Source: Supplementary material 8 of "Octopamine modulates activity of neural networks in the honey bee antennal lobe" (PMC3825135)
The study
The authors image calcium in olfactory projection neurons of living, restrained forager honey bees (Apis mellifera carnica), with and without odour, before, during and after bathing the brain in octopamine (1 mM, 10 mM, then saline wash).

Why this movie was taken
It appears to be one of a set of odour-response movies covering four conditions (before, 1 mM, 10 mM, wash). The file carries no odour or condition label; file order suggests the wash condition, perhaps with 1-hexanol, but this is unsure. Projection neurons of the right antennal lobe were backfilled with the calcium dye Fura2-dextran and imaged through a 20x objective. Each coloured patch on black appears to be one glomerulus, outlined by computer from its activity. Colour probably codes the change in the 340/380 nm ratio: towards red means higher calcium, dark blue lower. Odour recordings were made at 5 Hz, with 30 frames before a 2 s odour pulse. No clock or scale bar is seen in the frames provided.

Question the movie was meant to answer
Does calcium in the different glomeruli change during the recording, and if so where, when and in which direction?

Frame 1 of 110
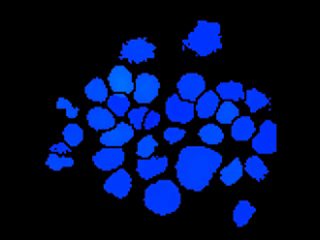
Projection neurons in the right antennal lobe of a living honey bee are close to their own pre-odour calcium level, each glomerulus reporting the pooled activity of the dye-filled dendrites inside it. In the bee, receptor axons of the same type converge on a glomerulus, where they excite the projection neurons. Local interneurons, many of them inhibitory, link the glomeruli and sharpen the pattern before projection neurons relay it to the mushroom body and lateral horn. An odour is therefore encoded by which glomeruli are active, how strongly and when. Because Fura2-dextran was backfilled into projection neurons, it reports this output, including spike-driven calcium entry, rather than receptor input.

The experiment asks whether octopamine, a modulator tied to arousal and reward in bees, alters resting or odour-evoked activity. This recording may come from the wash, but that is uncertain.

If the 5 Hz protocol applies, this frame precedes the odour by about 6 s. The thirty-three mapped glomeruli sit at nearly the same level, with two neighbours in one cluster slightly higher. The map probably shows change from each glomerulus's own pre-odour mean, so an equal level need not mean equal resting calcium. The difference between the two neighbours and the rest could be ongoing spontaneous activity, common in bee projection neurons, or baseline noise; one frame cannot separate them. No glomerulus shows a strong response.

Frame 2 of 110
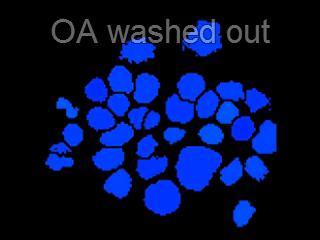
The projection neurons remain near rest, and the movie's own label, "OA washed out", now settles the earlier uncertainty: this is the wash recording, made after octopamine was rinsed from the bath. Octopamine acts through G-protein-coupled receptors, and in the bee antennal lobe other work places one of them, AmOA1, largely on inhibitory interneurons. Its effects could therefore reach projection neurons indirectly and outlast the drug in the bath, so this resting state need not match the pre-drug one.

The two neighbouring glomeruli that were slightly higher have fallen back to the level of the rest, while a few others shift slightly up or down without a shared direction. At 5 Hz this is one 0.2 s step, so it could be the end of a small spontaneous calcium event, but changes this small are equally likely to be noise. No odour response is visible, as expected this early.

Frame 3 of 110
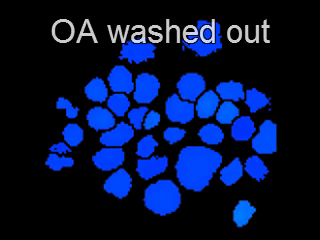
The projection neurons are still at rest, with only slight, uneven changes in calcium and no odour response. Four well-separated glomeruli rise a little: one inside a tight cluster, the smaller partner of a closely apposed pair, one in the opposite cluster that had dipped in the previous frame, and an isolated one at the edge of the map. Many others rise less or barely at all, and a few dip slightly.

Because the main risers are scattered and most of their neighbours do not follow, this does not look like a wave spreading through the lobe. Brief spontaneous spiking, restricted to single glomeruli, is known from other bee recordings and could produce such steps, but noise is as likely. Persistence would help to separate the two: spike-driven calcium usually clears over several 0.2 s frames, whereas noise should reverse at once. The faint, widespread part of the rise could reflect shared input, but also slight brain movement or a ratio fluctuation.

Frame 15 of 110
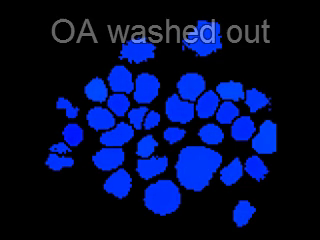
The projection neurons stay in their resting, pre-odour state for these 2.4 s (at 5 Hz), and the small rises seen earlier subside. The isolated peripheral glomerulus and the smaller partner of the apposed pair drop within about 0.4 s, which favours noise or a very brief event. One glomerulus in the tight cluster fades over roughly 0.4 to 0.8 s, slow enough to fit calcium clearance after a few spontaneous spikes, though the change is barely above the flicker.

Other glomeruli then fluctuate singly: the peripheral one and a large one at the margin rise briefly, while one beside the cluster dips and recovers within about 0.4 s. A brief pause in firing, perhaps from local inhibition, could cause such a dip, but so could noise. With no lasting or coordinated response, this is the baseline for judging the odour.

Most of the map ends slightly lower. Declining background activity might explain that, as might imperfectly cancelled bleaching or baseline drift.

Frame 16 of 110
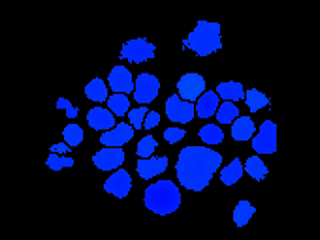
The projection neurons are still at rest, about 3 s before the odour is due if the 5 Hz protocol holds, and calcium changes in individual glomeruli without a shared direction. Within this single 0.2 s step, one round glomerulus in the cluster rises slightly, while the narrower one touching it and a wider one nearby fall. A large round glomerulus at the margin and the one cut off by the image edge also dip, and the small peripheral one that was lowest recovers.

Opposite changes in touching glomeruli argue against a calcium wave or whole-brain movement as the main cause. Inhibitory interneurons could lower one glomerulus while its neighbour fires, but a single small step cannot show that. The falls are also quick for calcium clearance from neurons, which favours noise. The large round glomerulus is no exception: each mapped glomerulus changes as a single unit and large ones flicker as much as small ones, so its size does not make the dip more believable. Only a dip that persists would support a real pause in spontaneous firing.

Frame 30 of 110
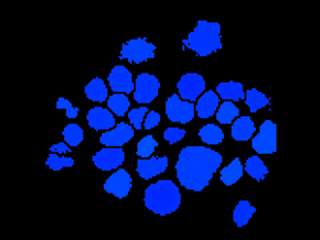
The projection neurons hold their resting state to what should be the last frame before the odour, about 2.8 s on at 5 Hz. The round glomerulus in the cluster that had just risen is the best candidate for spontaneous activity: its calcium stays slightly high for about 1 s, then declines unevenly over the next second or so, which would fit clearance after a few spikes, though the change stays small. The large round glomerulus at the margin recovers at once, so its dip gives little support for a sustained pause in firing.

Shortly before the end, several glomeruli near the image-cut edge dip together and recover within 0.4 s, most strongly the cut one itself and the small oval one nearby. Shared inhibition could do this, but slight brain movement is a serious alternative, especially at that edge. As they recover, one glomerulus in the opposite cluster rises for a single frame and falls back in the next, too brief to read as spiking. A few scattered glomeruli finish slightly higher, still within the baseline flicker, so they cannot be read as an odour response.

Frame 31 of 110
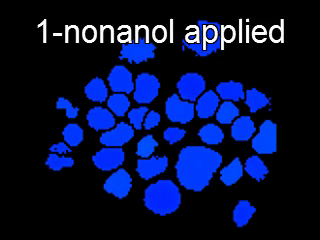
The odour is now being delivered, but the projection neurons have not yet responded. The movie's label names it as 1-nonanol, replacing the background's tentative 1-hexanol. Its arrival right after frame 30 fits the planned 30-frame baseline.

Calcium stays at the pre-odour level in the glomeruli that can be read, and the small differences between them persist. Two at the edge of the map are partly covered by the label. A lag is expected: the odour must travel to the antenna, bind receptors and depolarise receptor neurons, whose axons then excite projection neurons. Most of the delay is probably odour delivery, and spikes must then raise calcium enough for Fura2 to report.

In other bee recordings, 1-nonanol, a nine-carbon alcohol, excites a characteristic subset of glomeruli overlapping with those for similar chain lengths. A response here should therefore be selective and last several frames, unlike the baseline flicker.

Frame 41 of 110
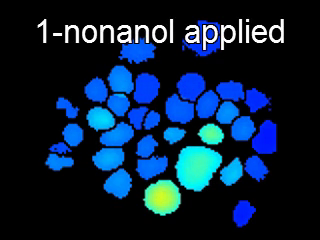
The projection neurons now respond to 1-nonanol with a fast onset followed by a partial decline while the odour is still nominally on. Calcium jumps within one 0.2 s frame of the label's first frame, most in the large round marginal glomerulus, then the small oval one and the broad one. Many others rise weakly, so the pattern is graded rather than all-or-none; scattered light may add to the weak signals.

All three strong responders are past their highest visible level by the next frame and fall to about half to 60% of their peak rise after 2 s. Two glomeruli beside the oval one, toward the image-cut edge, lose most of their rise within about 1 s. One in the opposite cluster instead climbs for about 0.8 s to its peak, so onset also differs. This phasic-tonic course probably combines receptor adaptation, synaptic depression and interneuron inhibition, with calcium clearance setting how quickly it shows.

The edge-cut glomerulus barely rises, then slips slightly below its pre-odour level; odour-driven inhibition is plausible, though movement or ratio drift remains possible at the edge. The round glomerulus in the cluster rises weakly here, whereas in the companion 1-nonanol recordings made before and during octopamine it falls well below rest. Inhibition there therefore seems weaker in the wash, or outweighed by excitation.

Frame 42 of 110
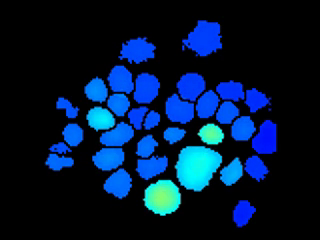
The projection neurons enter the odour-off period still active: the odour label has gone, yet 1-nonanol's strongest glomeruli remain well above rest. The large round marginal glomerulus drops clearly and the broad one sinks a little, while the smaller oval one barely changes. The oval one has been more active than the broad one since onset, and now almost matches the round one, so the glomerular code is changing in relative strength as well as fading. Different adaptation or inhibition in each glomerulus could do this, as could different calcium clearance.

Several weak responders fall further, including the small glomerulus beside the oval one and one on its other side, whereas one in the opposite cluster rises slightly. Most of these 0.2 s steps are close to baseline flicker. The fall may simply continue the earlier decline, because odour must still clear from the air stream and receptors. The edge-cut glomerulus stays low, with no visible rebound so far.

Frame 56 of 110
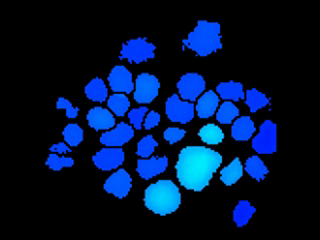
The projection neurons are returning toward rest after the 1-nonanol pulse, but one glomerulus responds to the odour's end: the larger of two isolated ones at the edge of the map, nearly at rest when the label vanished, climbs over about 1 s, stays raised for another second, then sinks most of the way back. It rises while most of the map is falling, so scattered light is a poor explanation. Release from odour-driven inhibition could trigger this late firing; in other bee recordings, some projection-neuron responses switch from inhibition to excitation at odour offset (PMC11377060).

The strongly driven glomeruli follow their own courses. About 0.4 s after the label disappears, the three strongest, along with several weaker ones, rise slightly; lingering odour, an offset burst or a shared ratio fluctuation could cause this. The oval one then drops within 0.2 s to a plateau, the round one falls by stages, and the broad one declines least, ending about level with the oval and above the round. The small responder beside the broad one loses little. The moderately active one in the opposite cluster holds for almost 1 s, then falls most of the way to rest.

Such differences make a single uniform clearance rate unlikely; prolonged firing, inhibition or calcium buffering may differ. The edge-cut glomerulus stays slightly below rest, without rebound.

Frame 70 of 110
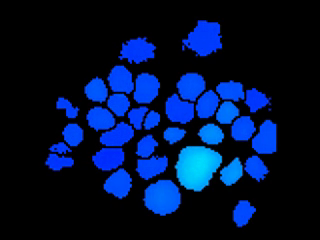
The projection neurons' response to 1-nonanol is narrowing between about 3 and 6 s after the pulse (at 5 Hz), with the broad glomerulus clearly the most active at the end. It sinks only slightly, and the smaller responder beside it barely changes, keeping over half of its peak rise. The large round marginal glomerulus instead loses most of its remaining rise within about 1 s, then levels off just above rest.

The oval glomerulus dips for one frame, returns to the plateau it has held since shortly after the pulse, briefly standing just above the broad one, then falls sharply over about 0.8 s. Because the round one sinks while the oval one holds, a shared ratio fluctuation is a poor explanation. A plateau followed by a quick fall is not simple exponential clearance; continued firing that then stops is plausible, but slow calcium release or buffering could contribute.

The edge-cut glomerulus climbs back gradually to the level of its neighbours without overshoot. That fits waning inhibition and returning spontaneous firing, though edge movement remains possible. The smaller isolated peripheral one rises briefly, for about 0.6 s, and fluctuates afterwards; a few spontaneous spikes could cause this.

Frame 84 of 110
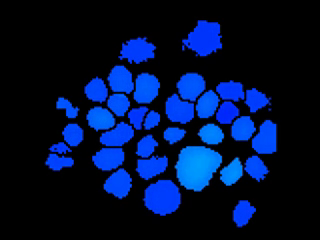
The projection neurons come closer to rest between about 6 and 9 s after the pulse (at 5 Hz), as the broad glomerulus loses roughly a third of its remaining calcium rise. Its decline is close to steady, with small wobbles no larger than its baseline flicker, and brings it about level with the small responder beside it. Such a slow, even fall could reflect firing that wanes gradually, or slow calcium removal from these dendrites. Most glomeruli dip together for one frame late in the interval and then partly recover, which is more likely a ratio fluctuation or slight movement than a shared change in firing. The large round marginal glomerulus is now near rest, while the oval and small responders remain modestly raised.

Just after that dip, one glomerulus in the opposite cluster jumps within 0.2 s and fades over the next 0.8 s. Its fast rise, slower decay and isolation make it a good candidate for a short burst of spontaneous spikes, although it is a single event.

One glomerulus next to the oval drifts from slightly raised to about its resting level; its lowest frames lie within baseline flicker, so they do not show inhibition.

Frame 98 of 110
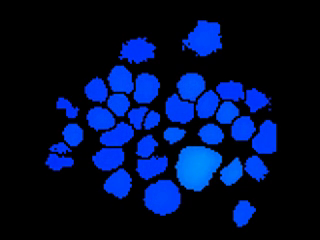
The projection neurons are almost back to rest about 11 s after the pulse (at 5 Hz), leaving a trace of the 1-nonanol response in the broad glomerulus and, more weakly, the small responder beside it. Both hold their level for about 1 s, dip slightly over roughly 0.6 s, then change little. Low-rate firing could sustain this residue, as could slow calcium clearance, or Fura2's own calcium buffering. The oval glomerulus falls, rebounds once and falls again, coming near rest after about 1.2 s and only flickering afterwards, while the large round marginal one stays near rest.

The glomerulus between the oval and edge-cut ones falls below its neighbours, becomes the lowest on the map about 1.4 s into this interval, dips again late on and recovers by the end. Inhibition or a pause in spontaneous firing could explain this, but the edge-cut glomerulus beside it tends to dip at similar times, so movement is a serious alternative.

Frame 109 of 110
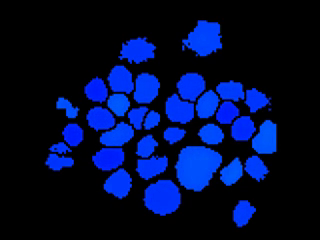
The projection neurons are now essentially back at rest, about 13.6 s after the pulse at 5 Hz, as the broad glomerulus gives up about half of its last 1-nonanol signal. It declines unevenly, but its steps are no larger than its flicker, so they do not show firing that stops in stages. The broad one and the small responder beside it still end slightly raised, which weak continued firing or slow calcium clearance could explain. The small responder jumps above the broad one for a single frame, probably flicker.

The edge-cut glomerulus rises above its resting level for about 0.6 s near the end, briefly the highest on the map. Spontaneous spiking is possible, but so is movement: in two companion recordings the glomeruli near that edge climb together late on, without any odour. The glomerulus between it and the oval one does not follow here until later, and then falls.

Overall, calcium rose selectively, decayed at glomerulus-specific rates, rose once after odour offset, and dipped slightly in one edge glomerulus. This wash recording alone cannot show what octopamine changed.

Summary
Receptor axons excite projection neurons within each glomerulus, local interneurons shape that excitation, and Fura2 reports the resulting projection-neuron calcium, shown here as change from each glomerulus's own pre-odour level. During this wash recording, the projection neurons rested with small, mostly uncoordinated fluctuations for the first 6 s (frames 1-30, assuming 5 Hz). 1-Nonanol was then labelled as applied, and calcium jumped within one 0.2 s frame of the label's start. It rose most in the large round marginal glomerulus, strongly in the oval and then the broad one, and weakly in many others. These three passed their highest level by the next frame but kept about half to 60% of their rise to the end of the roughly 2 s pulse (frame 41), while the edge-cut glomerulus slipped slightly below rest. Adaptation, synaptic depression and inhibition probably contributed to the early decline. After the pulse, an isolated glomerulus that had been nearly at rest rose for about 2 s, and recovery differed between the others: the round one was only slightly raised about 6 s after odour end (frame 70), when the broad one was clearly highest and the small responder beside it still held over half its peak rise. By frame 109, about 13.6 s after odour end, nearly all activity was back at baseline.

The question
Yes, calcium changes in different glomeruli, and the movie answers this clearly for the strong increases and partly for the decreases. Frames 1 to 31 show rest. Frame 41 shows high calcium in the round, oval and broad glomeruli, with moderate rises elsewhere, including one in the opposite cluster. Frames 46 to 52 show the isolated glomerulus rising after the odour. Frame 70 shows activity persisting mainly in the broad glomerulus and the small responder beside it, and frame 109 shows near-complete recovery. Only the edge-cut glomerulus stays measurably below rest (about frames 38 to 60), recovering by frame 70; movement or ratio drift could contribute. Most small baseline changes cannot be separated from noise. One recording cannot show what octopamine changed. The companion 1-nonanol recordings of the same glomerular map suggest that the wash did not simply restore the original response: the round glomerulus in the cluster falls well below rest before and during octopamine, but rises weakly here. Each movie has its own display scale, so only directions can be compared.

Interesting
First, the ranking of active glomeruli changes: the round one leads during odour (frame 41), the broad one afterwards (frame 70), and the oval one holds a plateau for about 3 s before falling within 0.8 s. This could carry an odour after-trace, or reflect different calcium buffering or clearance. I am confident of the reordering but not its cause. Repeated trials with simultaneous electrophysiology or voltage imaging would separate lasting spikes from slow calcium.

Second, the cluster's round glomerulus is inhibited by 1-nonanol in the companion recordings but not in this wash. Octopamine acting lastingly on inhibitory interneurons could do this, since in the bee some GABAergic ones carry its receptor (PMC3022584), but so could time or declining health of the preparation. I am confident of the change in direction in these four recordings, not of its cause. Longer washes, saline-only time controls and repeated trials would test it.

Third, an isolated glomerulus rises only weakly during the odour but clearly after it ends (frames 44 to 52), about seven times its baseline flicker. Release from inhibition could trigger late spikes. I am fairly confident of the rise, less of the mechanism, because it is one trial. Pulses of different lengths would show whether it follows odour offset; if it does, GABA blockers such as picrotoxin, with odourless air controls, could test the mechanism.

